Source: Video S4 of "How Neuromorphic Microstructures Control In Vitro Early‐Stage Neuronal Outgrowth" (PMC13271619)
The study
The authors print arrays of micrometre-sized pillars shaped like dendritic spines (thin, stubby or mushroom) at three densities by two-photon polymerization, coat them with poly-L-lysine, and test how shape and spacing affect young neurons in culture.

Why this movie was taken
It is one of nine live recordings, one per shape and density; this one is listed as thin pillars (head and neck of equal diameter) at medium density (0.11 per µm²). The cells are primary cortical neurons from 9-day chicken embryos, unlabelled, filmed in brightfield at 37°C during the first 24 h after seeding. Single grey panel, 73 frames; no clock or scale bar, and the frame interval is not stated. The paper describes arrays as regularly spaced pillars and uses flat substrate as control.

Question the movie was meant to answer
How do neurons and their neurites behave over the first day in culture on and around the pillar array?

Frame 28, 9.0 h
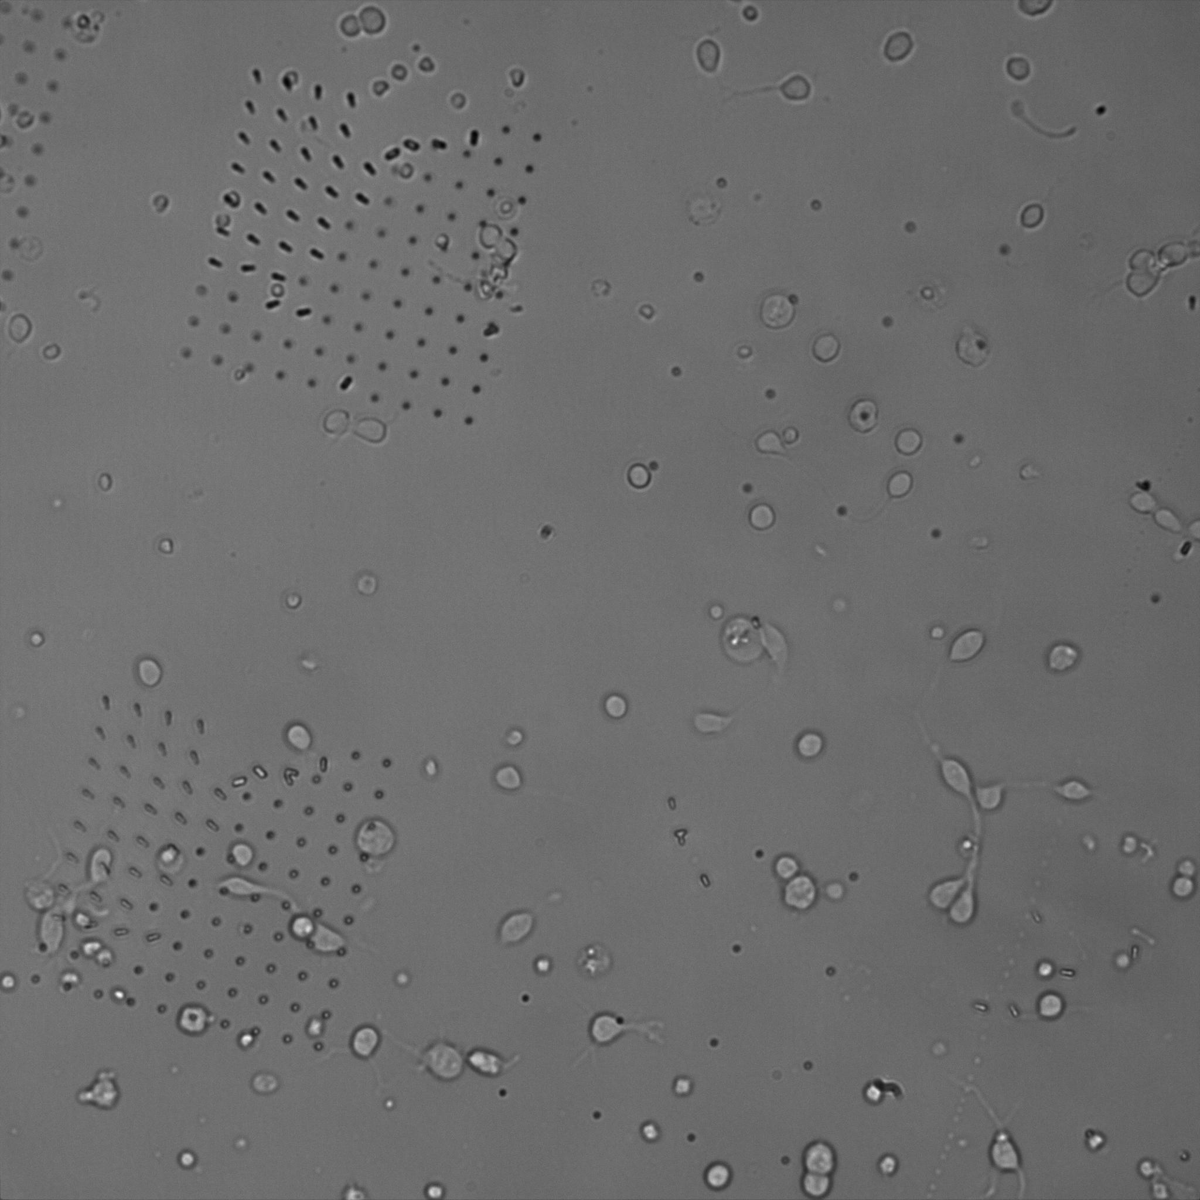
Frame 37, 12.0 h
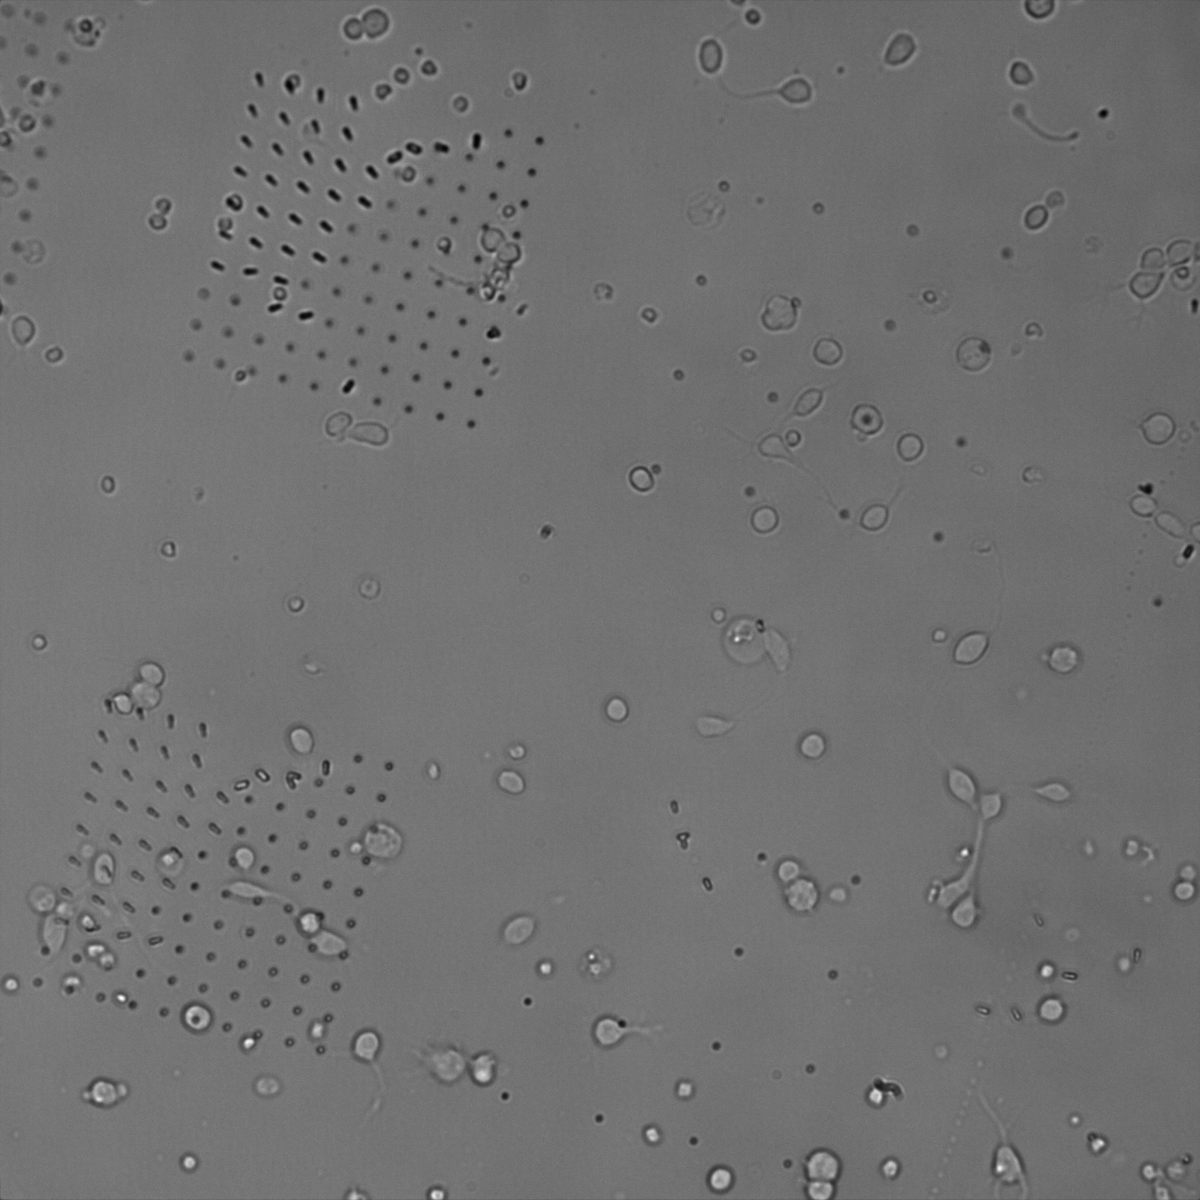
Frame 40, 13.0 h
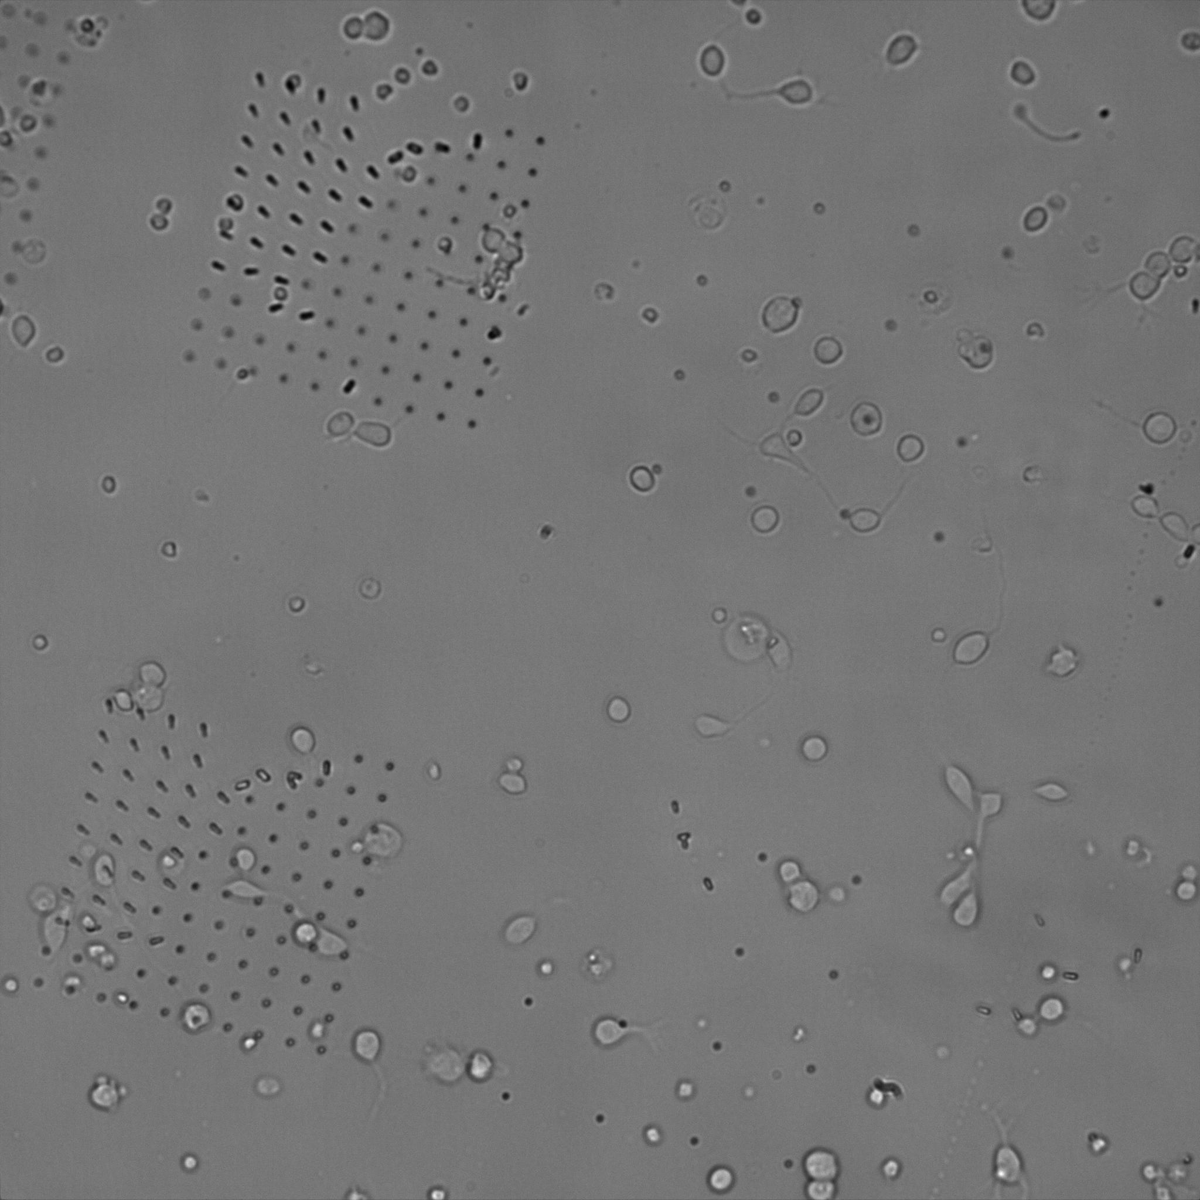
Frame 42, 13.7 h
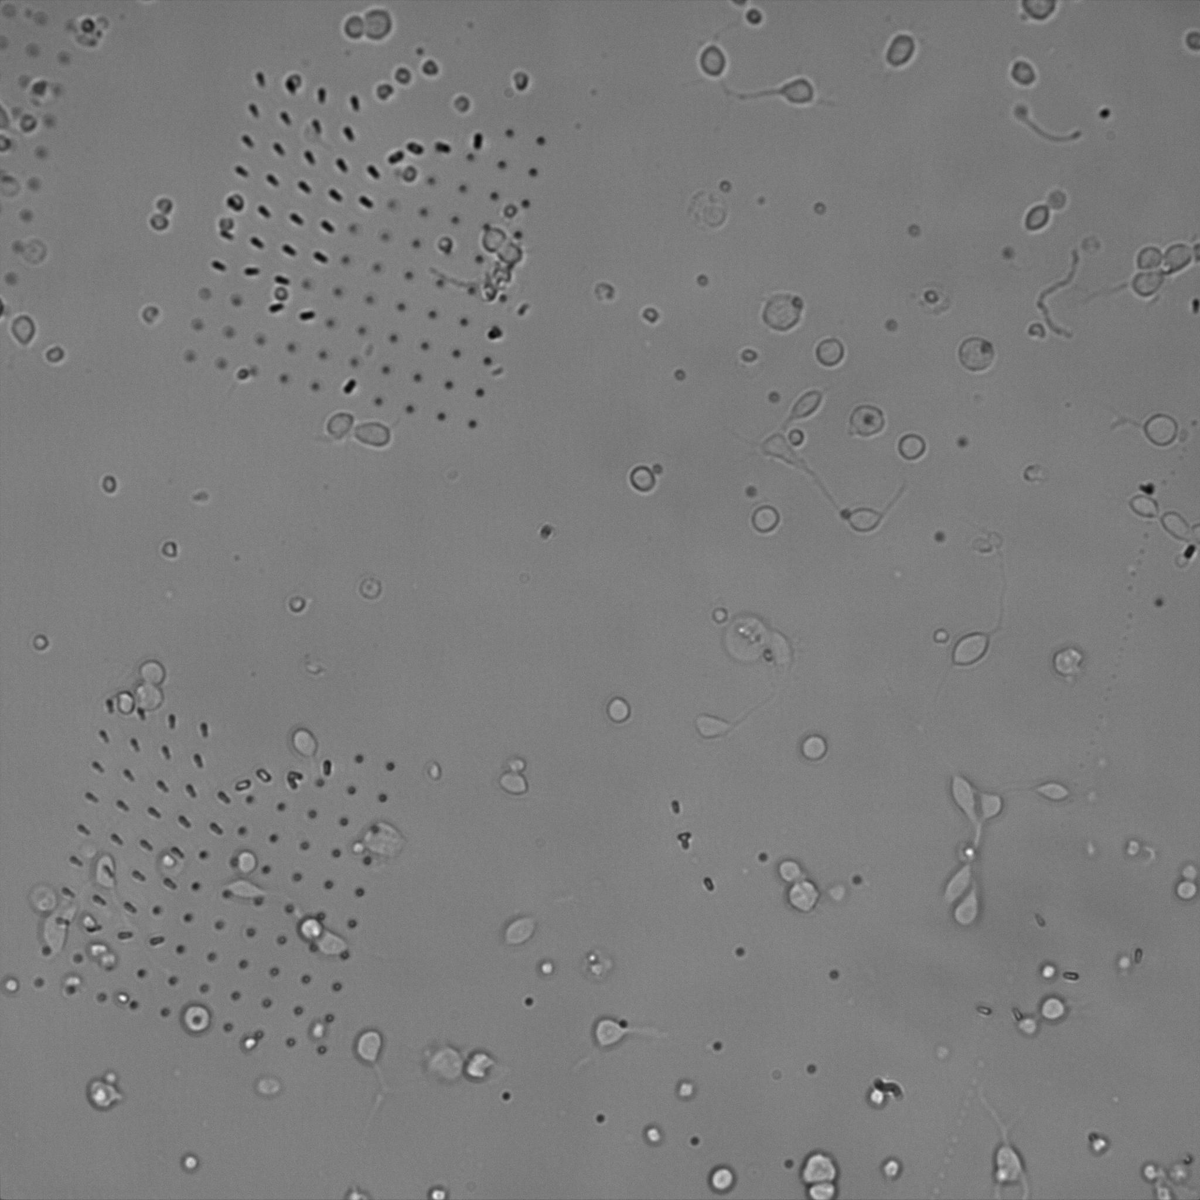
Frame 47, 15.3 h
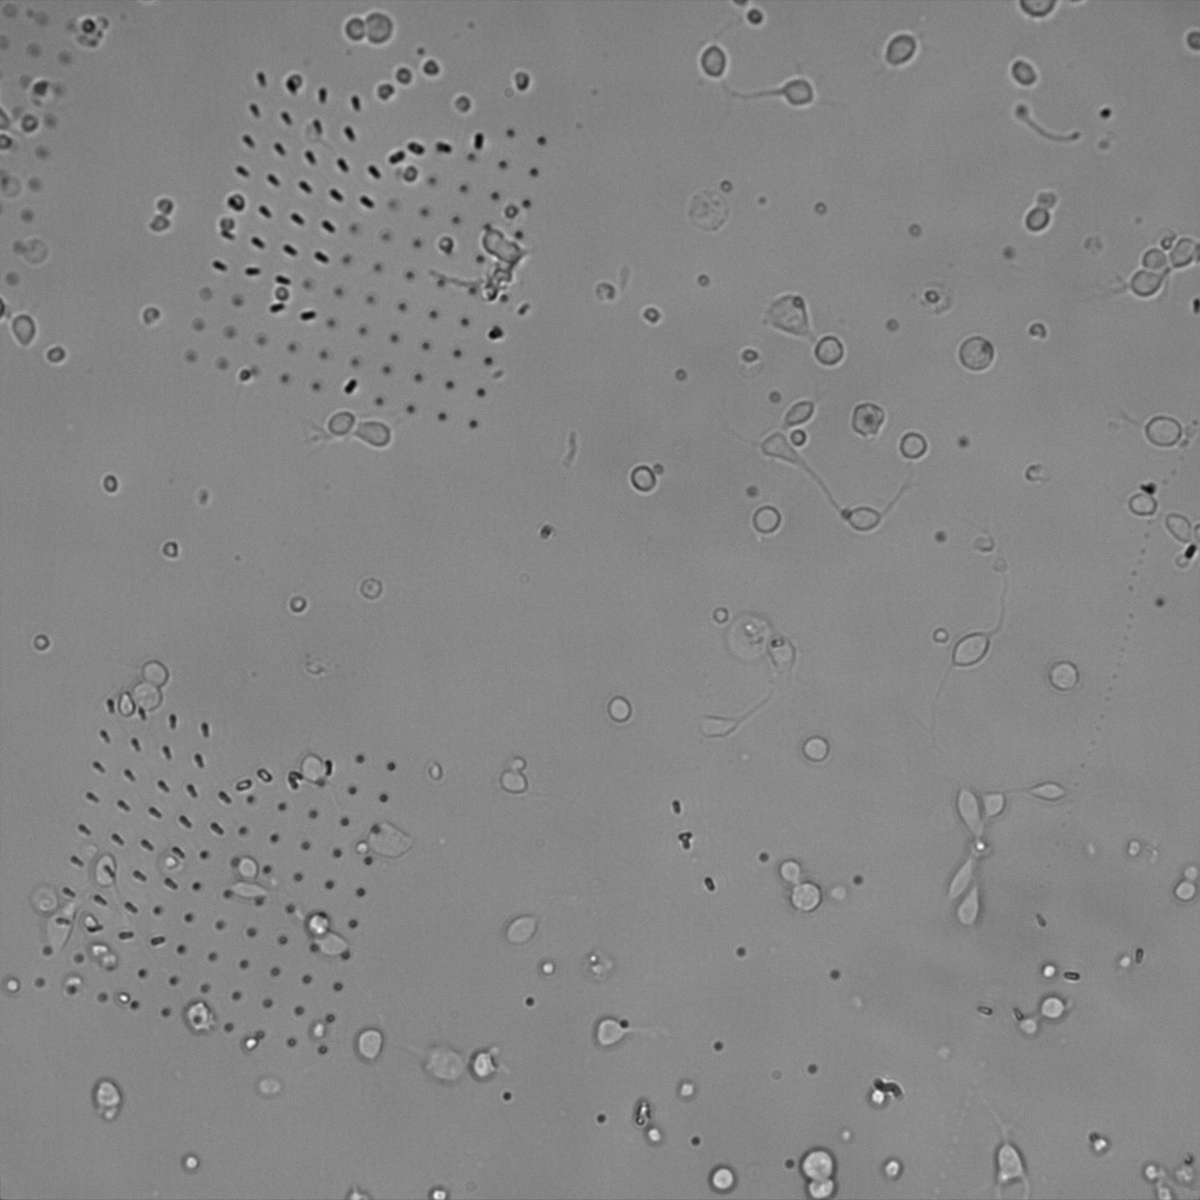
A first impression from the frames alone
A neurite-like process enters the dense patch quickly, then stays fixed for about 15 h. The notes missed this process. Seen: a faint short projection leaves the clump at 8.0 h. By 8.7 h a thin line reaches about two pillar spacings into the patch. It becomes clearer and slightly curved by 12.0 h, then keeps nearly the same course and end region to 24.0 h, with a small bead-like end in the last frame. Many neurites on open substrate retract, swing or shift over the same hours. Inference: adhesion to one or more pillars may stabilize a process and also halt its growth, so dense topography would favour capture over extension. A stalled or dead process, or a captured fibre, is also possible because the parent clump looks granular.

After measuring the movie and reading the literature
Drifting thread snagged on clump, not a neurite
A thin line that seemed to grow from a clump into the pillar patch and freeze is best explained as one loose thread that drifted in, caught on the clump and then swayed without growing; loose threads that arrive and lodge within one frame are also seen in another movie of the paper.

One line was examined. The first reader saw it leave a granular clump, reach about two pillars into the patch and stay fixed for 15 h, and proposed that pillars capture a process and stop it. The line is real; its growth and fixity are not.

What cannot be tested comes first. Frames are 20 min apart, nothing is labelled, and an automated search for similar captures missed this line itself, so I have no rate of such events.

Arrival. The later course is empty through frame 24 and holds a full-length, 49-px line at frame 27. A free filament lies above the patch in frame 23, one crosses it in frame 24, and one lies beside the clump in frames 25-26. That this is one object is inferred. Its visible part is half the length of the frame-23 filament, so the rest must be hidden or the objects differ.

Behaviour. Length stays at 49.7 px (sd 2.2). The free end swings: sd 4.5 px, median step 5.5 px, no memory between frames, while 3 of 4 nearby pillars move under 0.1 px. The same tracker gives 3.5-5.7 px at 7 of 7 columns of the line and 0.2-0.5 px at 9 of 10 columns of a neurite on flat substrate. A tip attached to a pillar should not swing. The mean course does persist, and segmented texture is clear in only 6 of 11 frames.

Comparators. One true neurite on this patch passes a pillar and extends, though the measure is noisy. One curved process on flat substrate in this movie is equally immobile for most of the day, which was a condition the first reader set for refutation.

Other movies. In 1 of 4 opened (file listed as S9), two filaments with debris appear within one frame, lodge for several frames and vanish. The one viewed frame by frame lay still, so swaying does not itself mark a filament. In the S8 file a filament occupies successive positions over five frames. Free filaments are clear in 3 of 4.

Paper. Figures 1-5 do not show this line; images of Figures S6-S12 could not be opened. The nearest work, PMC3681759, has pillars stabilizing labelled neurites and promoting growth, not halting it.

Conclusion. For this one line, a drifting filament of unknown identity snagged on the clump is about 90% likely. It gives no evidence for topographic capture. The mechanism of swing and attachment is untested.

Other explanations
1. Live neurite held and halted by pillars (about 4%). For: thin line touching a clump beside cells, passing two pillars, stable mean course. Against: full length at first appearance; free end swings 3.5-5.7 px (robust sd) so it is not held at the tip; a true neurite on the same patch (n = 1) passes a pillar and extends (reach 6 px at frame 49, 46 px at frames 69 and 71, but noisy and 27 px at frame 73) while its shaft is steady in the kymograph; a process on flat is equally immobile (n = 1), which was one of the first reader's own refuting conditions.
2. Dead or stalled process of the clump (about 4%). For: no growth, granular parent. Against: absent before frame 25 and preceded by a nearby free filament.
3. Imaging or registration artefact (below 2%). Against: 47 consecutive frames, pillars stable below 0.1 px. A focus change may explain why it 'becomes clearer' (contrast 0.040 to about 0.08; inference).

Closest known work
PMC3681759 (opened, passages) is the nearest: hippocampal neurons on pillars, F-actin patches stabilized at pillar contacts, pillars proposed as filopodial anchors that reduce protrusion-retraction events, with longer neurites. Same: pillar contact as stabilizer. Differs: labelled real neurites, enhanced rather than halted growth. Since the line here is not shown to be a neurite, nothing new is left over beyond a caution about loose filaments.
PMC13271619 (source, opened): same general claim that spines anchor and stabilize.
PMC6538782 (opened, passages): neurite-tracing software also traces fungal hyphae, so shape alone does not identify a neurite; not about contamination.
PMC5180168 (not opened, abstract opening): DRG neurons on silicon micropillars, context only.

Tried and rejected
Growth from the clump: rejected. Fixed line: rejected.
Automated search for lines that switch on and persist: it failed to find the known rod (no hit near it) and returned mostly neurites, cell motion and image-edge artefacts, so its counts are void; it did lead by eye to the two S9 lodging events.
Jitter comparison: first version had tracker jumps; in the second, the course for the (800-845) flat neurite left the neurite (robust sd 0.0-5.9) and is not used, though the kymograph there is steady; only the top flat neurite is used. Frame-to-frame ROI correlation is 0.74 for the rod, 0.90 for flat neurite, 0.84 for a region that turned out to hold a cell, 0.49 for blank; the 0.84 is not used.
Filament searches: broad one gave 195 hits, mostly cells; strict one gave 4, 6, 6, 8 and 1 hits in main, S9, S7, S8 and S5 files, misses known filaments (e.g. main frames 24, 42, 45, 46), and a few hits are debris or neurites.
Duplicate-frame threshold was wrong for 0-1 images; the minimum difference is 0.0097, so no frames are identical.

